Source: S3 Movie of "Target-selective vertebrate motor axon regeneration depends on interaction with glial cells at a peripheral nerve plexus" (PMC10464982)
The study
The authors use a laser to cut all the motor nerves that supply the pectoral fin of living larval zebrafish, about 5 days old, leaving the fin itself uninjured. They follow the axons afterwards and ask what part local glial cells play.

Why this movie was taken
To film axons and Schwann cells together in the same fin after nerve transection. Axons carry Tubb:dsRed and Schwann cells carry 37A:Gal4, UAS:EGFP; the merged opening image is labelled with axons in green and Schwann cells in magenta. No Schwann cell ablation is described for this movie. It opens with a pre-transection maximum projection of the abductor muscle innervation (labelled 40x). The timelapse starts about 18 h after transection, with 20 min between frames, and is shown as a merge, then axons only, then Schwann cells only (greyscale, as in the last frame). The same period is therefore replayed. Larvae were anaesthetised, mounted in agarose and imaged by spinning disk confocal at 28°C. Scale bars 25 µm; the bar length differs between the opening and final images. Orange and white arrows are the authors' marks. No clock is visible in the two frames seen.

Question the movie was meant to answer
After nerve transection, how do axons and Schwann cells behave over time, and how are their positions related?

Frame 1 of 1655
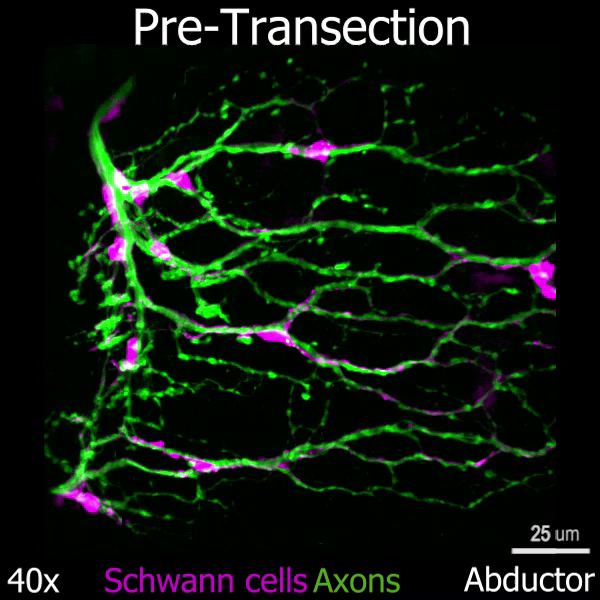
The abductor muscle of this larval pectoral fin is still fully innervated, with axons and Schwann cells sharing the same tracks. Motor neurons, whose cell bodies lie outside the fin in the spinal cord and hindbrain, send axons in through nerves at the fin base. Tubb:dsRed shows these converging in two places there, one thick trunk and a smaller entry site, then sorting into bundles that split and rejoin across the muscle. The bundles are continuous, and finer side branches carry bead-like swellings, many of them probably presynaptic boutons on muscle fibres; beading here need not mean degeneration, since nothing has been cut.

The 37A-driven EGFP marks Schwann cell bodies, clustered on the proximal trunk and spaced along major bundles, some at forks. Their thin processes follow the axons, while many terminal branches show little EGFP, through sparse coverage or weak or mosaic expression. In other peripheral nerves, Schwann cells support axons, clear debris after injury and guide regrowth.

Transection will separate these axons from their cell bodies while sparing the fin. The distal axons should then degenerate, so the test is whether Schwann cells hold their positions and shapes without axons, and whether regrowing axons follow them. This single image establishes the intact map for comparison.

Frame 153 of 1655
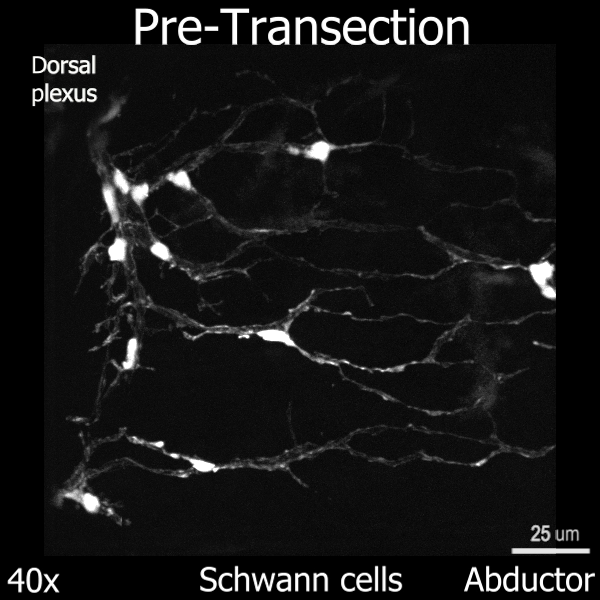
Nothing biological has changed. This is the same intact fin, now with its axons and Schwann cells shown separately, and the new label names the thick entry site as the dorsal plexus.

Viewed alone, the Schwann cells form a nearly continuous scaffold. About a dozen cell bodies are visible, most near the plexus, yet their thin processes run along most major bundles, through the forks and out to the far side of the field. Each cell probably covers tens of micrometres of nerve, although a shared EGFP label hides where one cell ends and the next begins. The bright cell bodies probably reflect thick cytoplasm, so dim processes need not mean weak contact.

This refines my earlier note: fine Schwann processes also enter some side branches, especially near the fin base. Many beaded terminal axons still lack detectable EGFP, including those in the muscle between the lower bundles. Axons there may regrow without a glial track, a useful comparison after transection.

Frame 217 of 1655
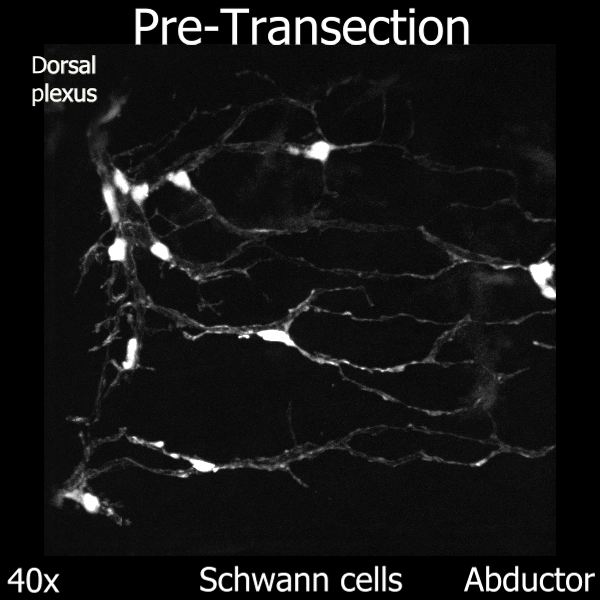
The Schwann cells have not changed, because this is the same pre-transection projection held on screen. Every cell body and process is identical, so the stillness says nothing about how motile these cells are in an intact nerve; no time has passed in the fish.

The baseline does contain features worth following after the cut. One elongated Schwann cell body sits just before a fork in a middle bundle, with processes entering both daughter branches. Farther out, a thin process links neighbouring bundles, so the glial network is cross-connected as well as branched. If Schwann cells persist without axons, such forks and links would probably be where regrowing axons have to choose a path. If instead the cells depend on axon contact for their shape, the thinnest distal processes would be likely to retract or fragment first.

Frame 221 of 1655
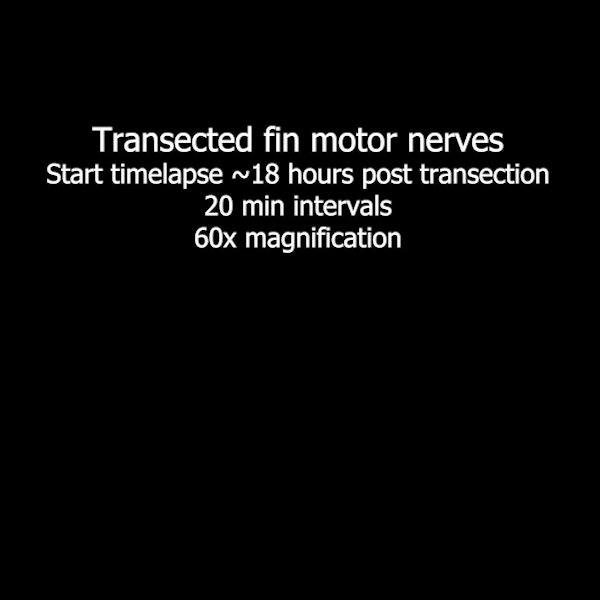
The fin passes unseen from intact to injured here: a title card replaces the tissue, and the motor nerves are cut about 18 hours before filming resumes. Cut axon segments lose supply from their cell bodies, and in other larval zebrafish motor nerves they fragment within hours, after a lag, and phagocytes clear the debris. The initial breakdown has therefore probably happened off camera, and surviving proximal stumps may already be regrowing. Neither is shown yet.

The first post-injury image should show whether the Schwann cells still hold their tracks after those hours, and whether axons or only debris remain. It cannot show how any difference arose. Sampling every 20 minutes should resolve steady axon extension and slow Schwann cell remodelling, but would miss brief filopodial probing. The change from 40x to 60x means cell size and coverage need matching to landmarks before a Schwann cell is called enlarged or lost.

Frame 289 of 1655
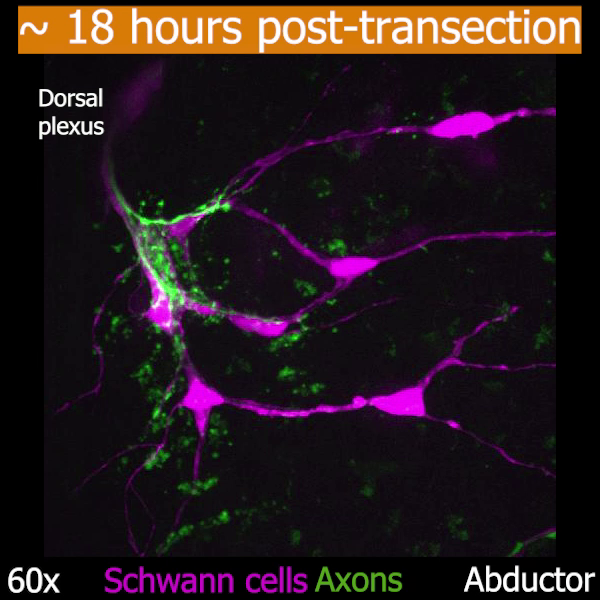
Roughly 20 hours after the cut, the distal axons have broken down but the Schwann cells still hold the nerve's layout. The label gives about 18 hours, but this image matches the time point about two hours into filming. Across the muscle, Tubb:dsRed is now mostly scattered puncta and clumps, the debris of degenerated axons. Many clumps lie off the glial tracks, probably at former terminals or inside phagocytes, which are unlabelled here.

The Schwann cells keep long processes that branch, cross-link and run well beyond any continuous axon. This weakens the idea that they need axon contact to stay extended, although some fine processes may have been lost, and the higher magnification makes cell bodies look larger.

Continuous axons are present again near the dorsal plexus. One bright bundle reaches the first fork and thinner ones lie along neighbouring Schwann cells, all closely apposed to glia. They are probably early regrowth, since long-cut segments should have fragmented, but only extension over coming frames can exclude surviving remnants. Most glial paths ahead of them lack a continuous axon.

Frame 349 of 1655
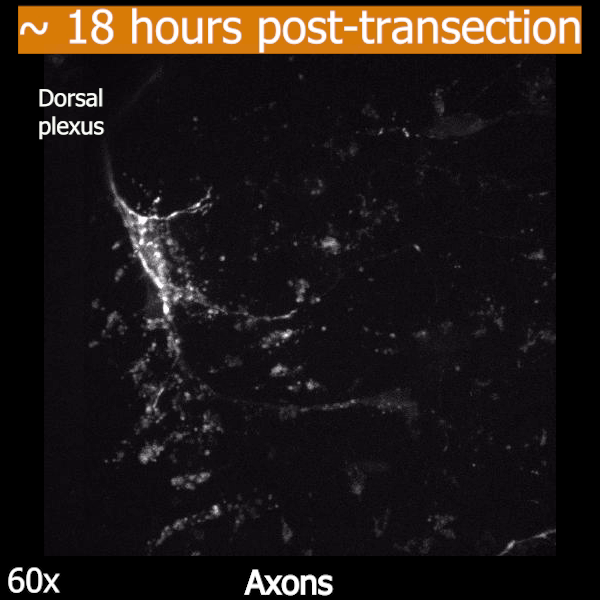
Seen without the glia, regrowing axons still appear to be confined mainly to the first stretches of nerve beyond the dorsal plexus. The upper bundle ends in several fine, splayed tips just short of the first fork, which fits axons exploring with growth cones better than blunt surviving stumps. A thinner axon follows the middle track past the nearest Schwann cell body and stops in debris. Another continuous segment lies in the opposite corner of the field, perhaps supplied by a second nerve.

The upper tips sit slightly short of their position in the merge, and some clumps are shifted, because this view is the start of filming and the merge was taken about two hours later. Read in that order, the difference is early growth of the upper axons, not retraction.

Faint outlines of Schwann cell bodies show EGFP probably leaking into this channel, so the dim line along the lower glial track need not be an axon. Isolated bright fragments on the upper track are probably remnants of the old axons.

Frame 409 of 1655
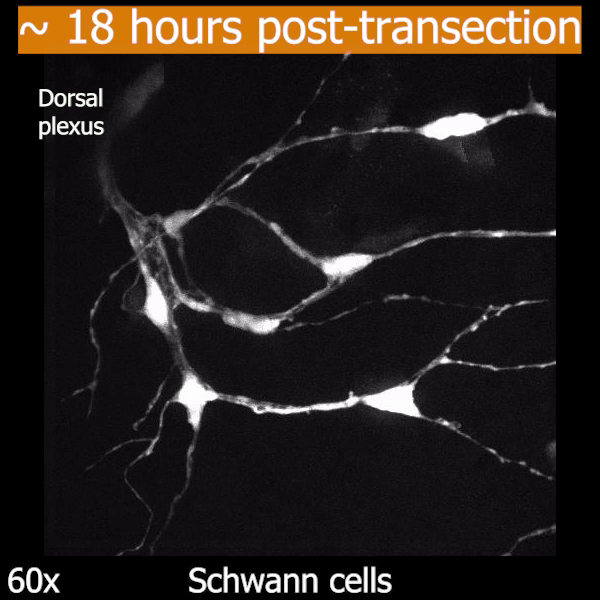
The Schwann cells remain a connected scaffold along degenerated nerve tracks, so most of this network does not need intact axons to persist for about 18 hours. The change from axon to Schwann cell view does not record new growth. Seven cell bodies stay spread along the tracks, most still elongated, with long processes. Some distal processes look thin and varicose, perhaps from partial retraction.

Compared with the axon view, the upper axon tips lie close to a fork in the glial track, and the middle axon ends just past a Schwann cell body where two processes diverge. These axons may be choosing a path there, though one time point cannot show pausing. The brightest part of the lower track matches strong EGFP, supporting leakage over an axon, without excluding a thin one.

Many debris clumps in the muscle have no matching EGFP, so other cells probably hold some of them. Near the plexus, debris overlaps the mottled glial mesh, where Schwann cells may be engulfing it.

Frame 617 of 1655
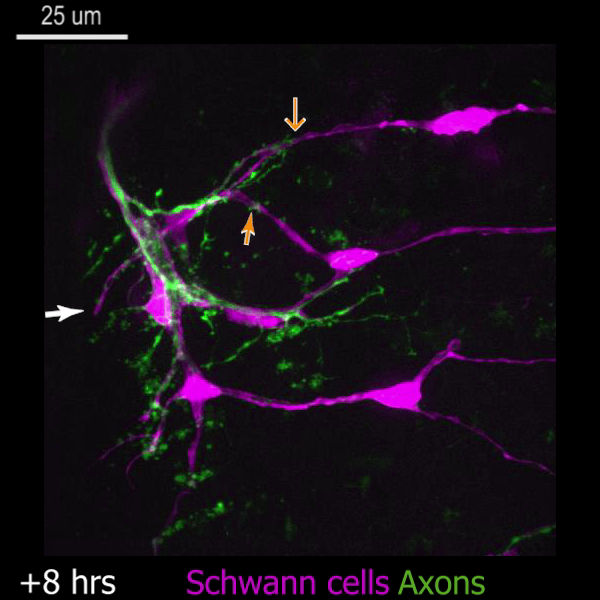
Over about eight hours, the axons regrow along the Schwann cell scaffold. The upper bundle advances some 20-25 µm, past the first fork and onto a glial track already in place, so these are growing axons rather than surviving remnants. Axon signal now also appears on the other arm of that fork, so axons probably enter both. Middle axons pass the next Schwann cell body and fan into muscle, several beyond detectable EGFP, so glia are probably not required for every short terminal extension.

Meanwhile, Schwann cells without axons withdraw thin processes. The one beside the plexus shortens abruptly midway through the interval, then stays short; an outer branch on the lower track collapses to a rounded stub. This corrects my earlier view: main tracks persist without continuous axons, including the lower one, but fine processes may need axon contact.

Around the plexus, dense clumps give way to smoother axons as debris is cleared, though the cells removing it cannot be identified.

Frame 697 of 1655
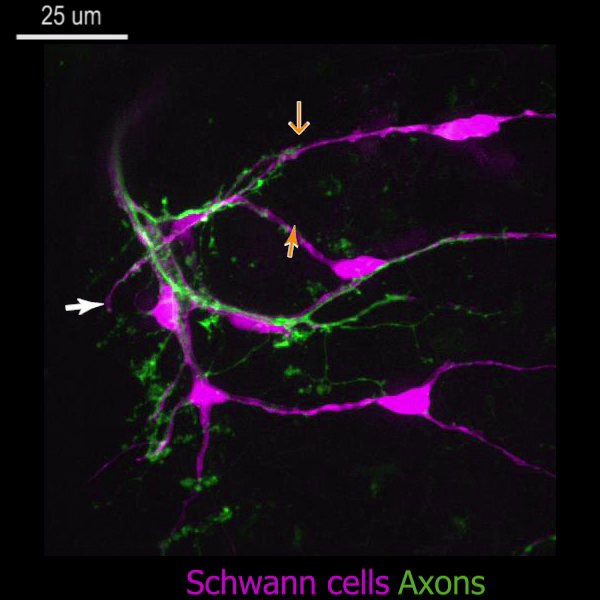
Regrowing axons now advance at very different rates on glial tracks that all look intact. Those on the middle track pass the next Schwann cell body near the start of the interval and cover about 20 µm of its long outer process in under two hours. They then hold for some two hours before reaching at least 30 µm near the end. Axons on the lower arm of the first fork creep only 7-10 µm toward the same cell, confirming that axons took both arms, while the splayed upper front barely moves. A Schwann track is therefore not enough to set the pace. Axon maturity, local debris or adhesion, and competition for targets could all contribute.

Thin branches also lengthen through muscle with no detectable EGFP, and one ends beside a lower-track Schwann cell. These are probably terminal branches seeking muscle fibres.

The Schwann cell process near the plexus stays short, and the rounded stub on the lower track is absorbed, leaving a smooth process. The main lower track persists without a clear axon, so its upkeep still appears independent of axon contact.

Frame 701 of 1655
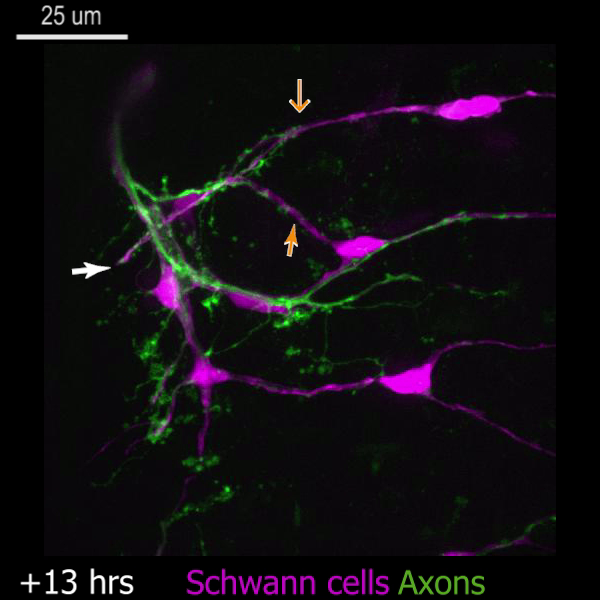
The Schwann cells and axons are almost unchanged over this short step. The thin Schwann cell process near the plexus is the exception: it appears to lose its curved outer tip, roughly 5 µm, and now ends as a brighter, straighter stub. A taut process losing its end anchor and recoiling would fit. However, the whole fin jumps by a similar distance and the EGFP view dims by about a quarter in the same step, so the thin tip may simply have left the imaged depth. A lasting withdrawal is not established.

The regrowing axons hold their positions relative to Schwann landmarks. Both fronts beyond the first fork are essentially still, and the muscle branch beside the middle track changes little at its tip. The shared movement of the fin is not growth. It brings a Schwann cell into view along the axon in the far corner, so that axon also has glial company.

The +13 hrs label fits time since filming began, about 31 h after the cut. A new 13-hour gap is unlikely with fine branches this similar.

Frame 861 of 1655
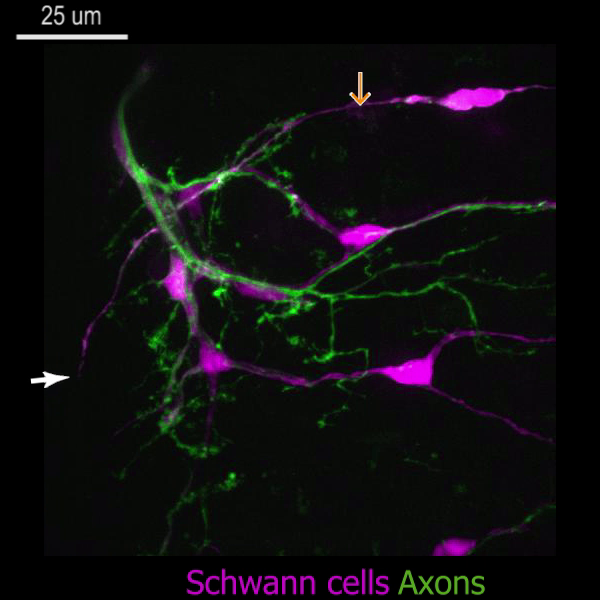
Over roughly nine hours, the regrowing axons re-form connections along the Schwann network, while one Schwann process proves dynamic rather than lost. Axons on the lower arm of the first fork reach the next Schwann cell body within about three hours, cross it, and meet the middle track, so this glial link is probably being used as a bridge.

Other branches lengthen by up to about 30 µm through muscle without detectable EGFP, and some reach the lower Schwann track from the side. On the upper arm, the clearly visible axon front barely advances, and the Schwann process ahead thins. A very fine axon there cannot be excluded.

The Schwann process near the plexus extends, briefly withdraws, then regrows to about 35 µm, which rules out lasting withdrawal. Tubb:dsRed signal overlaps its inner part and later continues faintly toward the tip, so the process is probably extending together with a thin axon, although dsRed taken up by the Schwann cell would look similar. In another zebrafish nerve, denervated Schwann cells also extend exploratory processes (PMC4214607).

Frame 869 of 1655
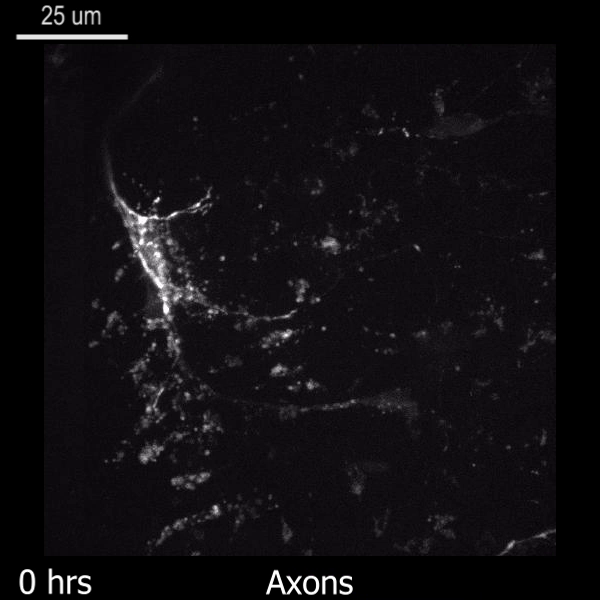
The axons have not retracted and the debris has not returned: the sequence has gone back to 0 hrs, about 18 h after the cut, now showing Tubb:dsRed alone. Set against the late state, this shows what the nerve had to rebuild. Allowing for movement of the fin, the upper splayed tips and the middle axon's tip lie close to the two Schwann forks from which later branches spread. Growth cones may slow there while choosing a path, though one time point cannot show a pause.

Most debris clumps in the muscle are gone by the late state, including many away from Schwann tracks, so other cells, perhaps macrophages, probably help clear them. Beyond the middle tip, a very faint line ends in a bright dot. It may be a pioneer axon, an old remnant or EGFP leakage along the Schwann process, so the visible front may underestimate the first regrowth.

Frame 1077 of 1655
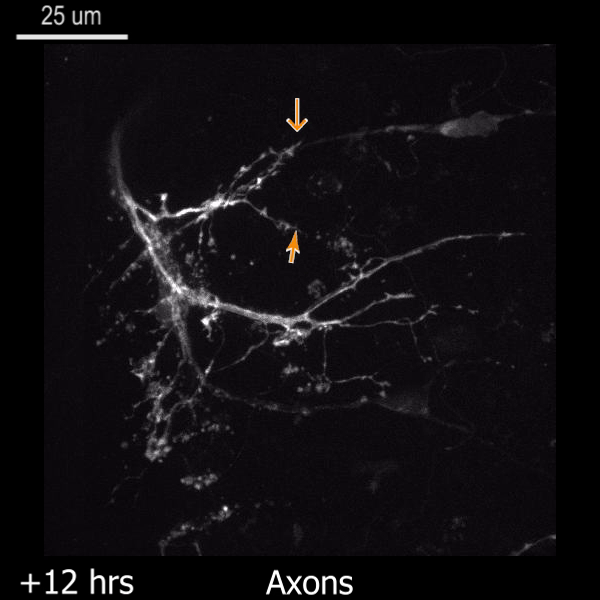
Regrowing axons push through two forks at different times, and the axon-only replay now supports a pause at the middle one. Axons stay near the Schwann cell body there for about four hours while the bundle behind them brightens, probably as followers join. They then send out several branches, and one grows roughly 35 µm between +6 and +12 hours. At the upper fork, axons spread along the upper arm first and slow after about +8 hours. The lower arm becomes clear only around +8 hours and extends by some 7-9 µm, consistent with later axons choosing another path.

Other axons branch into muscle beside the fin base as debris there shrinks, so reinnervation is not only distal. Whether their beads are new synapses is unknown.

The faint line once seen beyond the middle tip lies on the later route, but does not visibly grow ahead of the main front, making an early pioneer less likely. On the upper outer track, dsRed rises about fivefold after +8 hours while EGFP rises less than twofold, so leakage alone does not explain it. It appears along the whole stretch together with the Schwann cell body, without a visible front, so a thin axon and dsRed held inside the Schwann cell both remain possible.

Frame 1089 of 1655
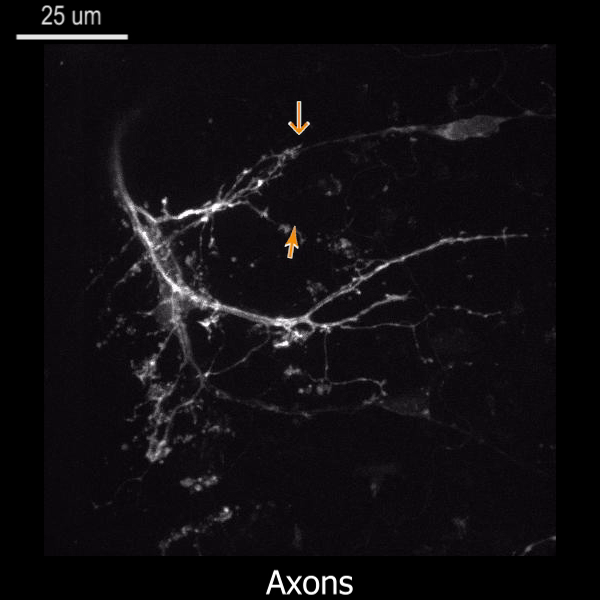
The regrowing axons are now extending mainly through fine muscle branches, while the leading axons on the Schwann tracks largely hold position. Beyond the middle Schwann fork, one thin branch lengthens by roughly 5 µm, and another near the fin base gains a few micrometres. Playback suggests this took well under an hour, a pace similar to the earlier active growth, so these axons can still extend; the stall at the upper fork is therefore probably local. Its splayed upper-arm axons still stop where the dim Schwann-associated line begins, and the longest middle branch advances little.

On the lower arm of the upper fork, the axon's outer stretch becomes faint and appears broken only at the end, while the beads beyond it remain. A thin axon leaving the imaged depth would look the same, so this does not establish retraction or a second degeneration. The debris clumps between the tracks barely change, consistent with clearance being slower than branch growth.

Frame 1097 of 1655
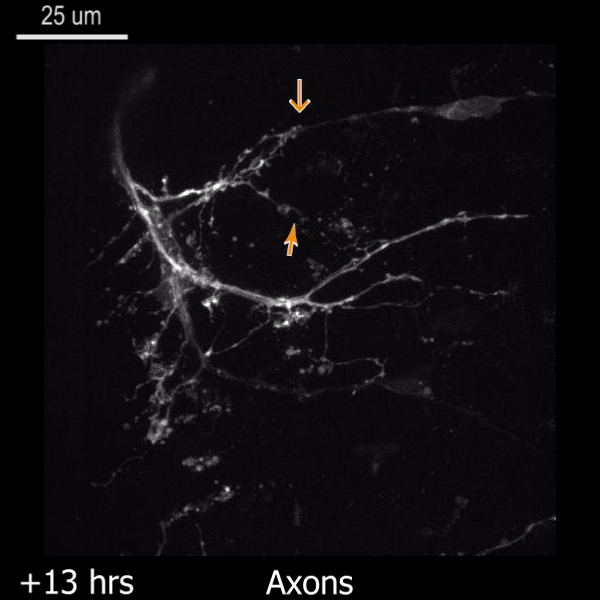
The regrowing axons are making only small, local adjustments, while their main fronts hold position. Once the shared movement of the fin is discounted, the upper-arm tips and the longest middle branch have not advanced. One side branch beyond the middle Schwann fork has probably gained 2-3 µm, so terminal exploration seems to continue while its neighbours pause.

On the lower arm of the upper fork, the beads keep their spacing and a faint line still links them, continuing past the last bead. This makes the apparent break noted earlier more likely weak signal than retraction. A fine connecting branch farther out also dims, but its beads stay in place, so loss is not established.

At the middle fork, a small ring of axon signal is no longer open. It could be a branch loop tightening or debris being rearranged, though a slight change in imaged depth could also hide it. Axon segments newly visible near the edges came into view as the fin moved. The +13 hrs label places this about 31 h after the cut.

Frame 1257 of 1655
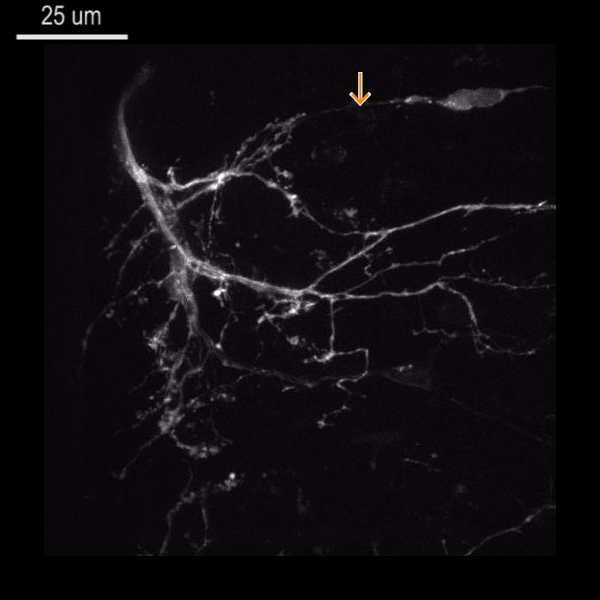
Regrowing axons now consolidate one route beyond the upper fork while the other stays weak. On the lower arm, axons advance nearly 20 µm from roughly +13 to +17.5 hours and meet the axons already on the middle track. Their connecting strand then becomes brighter and more continuous, probably because followers join or the pioneers thicken. This axon-only replay shows the crossing seen in the merge more clearly.

On the upper arm, a faint, beaded signal reaches about 13 µm beyond the splayed tips by around +17 to +18 hours, where the authors' arrow then stays, and it gains little strength. dsRed along this track has risen nearly tenfold since the start while EGFP has changed little, so a thin axon has probably explored it. The neighbouring Schwann cell body brightens too, so dsRed inside that cell is not excluded. Losing a stable partner or Schwann support could explain the failure to build a bundle, as the merge showed that process thinning.

Thin axon lines also lengthen beside the plexus, and middle-track branches keep growing, one turning toward the lower track, while debris near that fork shrinks. Regrowth therefore continues to about +22 hours, or 40 hours after the cut.

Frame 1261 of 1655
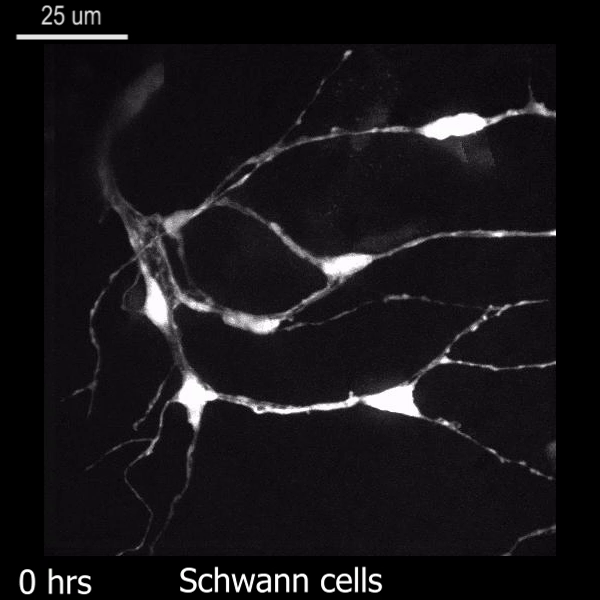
The axons have not been lost again: the sequence returns to 0 hrs, about 18 hours after the cut, now showing only the Schwann cells. Read against the late axon map, it shows that the main regrowth routes were laid out beforehand. A continuous glial bridge about 27 µm long already joins the upper fork to the next Schwann cell body, and another process links that body to the middle track. Axons later filled this whole loop and its outer extension, so Schwann cells probably offered an adhesive path rather than being drawn in behind the axons.

The map does not predict everything. The upper outer track is equally continuous here, yet axons failed to become established on it, and its signal later became faint where the authors' arrow points. Loss of glial continuity could cause that failure or follow from it. Several late muscle branches also have no matching process here, so some growth left the early scaffold, although new Schwann processes could have joined them later.

